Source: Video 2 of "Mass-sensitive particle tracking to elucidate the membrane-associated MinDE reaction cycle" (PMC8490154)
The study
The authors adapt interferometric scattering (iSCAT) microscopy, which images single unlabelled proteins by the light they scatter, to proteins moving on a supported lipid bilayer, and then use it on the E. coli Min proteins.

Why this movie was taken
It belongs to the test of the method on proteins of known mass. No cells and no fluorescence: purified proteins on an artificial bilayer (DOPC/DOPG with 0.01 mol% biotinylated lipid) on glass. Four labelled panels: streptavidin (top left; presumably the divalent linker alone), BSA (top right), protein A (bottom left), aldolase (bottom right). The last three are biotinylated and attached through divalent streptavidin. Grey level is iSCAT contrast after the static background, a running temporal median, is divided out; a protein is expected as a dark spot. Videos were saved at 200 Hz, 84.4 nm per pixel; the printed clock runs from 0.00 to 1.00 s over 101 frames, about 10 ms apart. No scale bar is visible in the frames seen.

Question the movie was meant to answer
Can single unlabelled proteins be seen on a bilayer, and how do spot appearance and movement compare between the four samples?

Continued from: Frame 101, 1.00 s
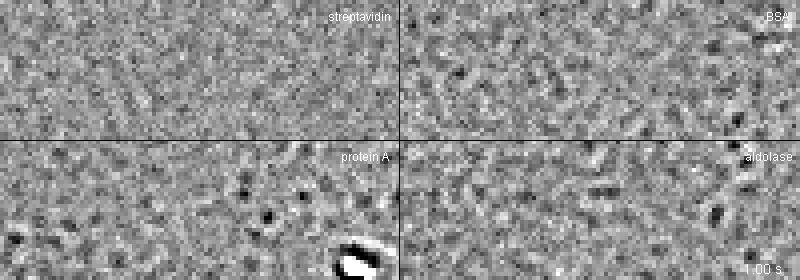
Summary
Biotinylated lipids in a fluid bilayer hold divalent streptavidin, which presents a second site to a biotinylated protein. The complex then diffuses in two dimensions: membrane drag sets its speed, and its total protein sets how strongly it scatters. At 0.00 s protein A and aldolase already show compact scatterers, which soon prove mobile. Protein A complexes wander throughout, usually by 0.1 to 0.4 µm per 10 ms; two mid-panel neighbours drift apart by 0.95 s, so their closeness was not lasting binding. In aldolase, one very dark complex can be followed from 0.00 s until it leaves view at about 0.95 s: it wanders locally (0.26 to 0.35 s), travels about 1.3 µm by 0.44 s, then hugs the edge of view. Beside it, three held complexes stay put for 100 ms or more (between 0.10 and 0.30 s) and leave their sites at about 0.22, 0.25 and 0.31 s. Contrast often fades, streaks and recovers, more likely through motion blur or overlapping interference than mass change. BSA yields faint, brief spots; streptavidin stays near noise.

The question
Largely yes for two samples, weakly for a third. Individual unlabelled complexes are clearly visible in protein A and aldolase (0.00, 0.20, 0.58 and 0.80 s). The long aldolase track gives about 1.2 µm²/s (0.12 to 0.48 s), and protein A's frame-to-frame loss of overlap fits roughly 1 to 2 µm²/s. Whether each spot holds one protein is not shown. Pixel noise is equal in the four panels, so they can be compared: at one threshold, dark spots number about 8 per frame in protein A, 6 in aldolase, 1.4 in BSA and 0.1 in streptavidin. BSA's speckle is also stronger than streptavidin's at the size of a spot, so BSA is probably present but faint and blurred. Its best short track runs from 0.83 to 0.87 s, too little to measure mobility. The darkest cores in protein A and aldolase are clipped to black, and protein A outshines heavier BSA, so contrast by eye does not rank mass.

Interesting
First, protein A scatters strongly for its mass (0.00, 0.20 s). Several streptavidins per protein, or clusters, could explain this; BSA being sparse could explain its few spots but not their faintness. The mismatch is fairly certain, its cause is not. Contrast histograms across protein and linker dilutions, with mass photometry in solution, would test it.

Second, aldolase complexes differ in mobility side by side (0.12 to 0.30 s). Free diffusion at 1 µm²/s would carry a complex about 0.6 µm in 100 ms, yet three stay within about 0.1 µm, so chance is unlikely. Extra lipid anchors or local pinning could hold them. Varying biotins per protein and biotin-lipid density would test anchors; mapping whether pauses recur at the same sites would test pinning.

Third, the darkest aldolase complex still moves near, or moderately below, lipid speed (0.00 to 0.95 s). It may be several tetramers on few anchors, with mass above the membrane adding little drag. In dynamin, by contrast, diffusion slows as oligomers grow, read as more membrane contact per subunit (PMC8490153). This is tentative, from one track whose later part is cropped. Comparing contrast with diffusion over many long tracks, before and after removing aggregates, would test it.

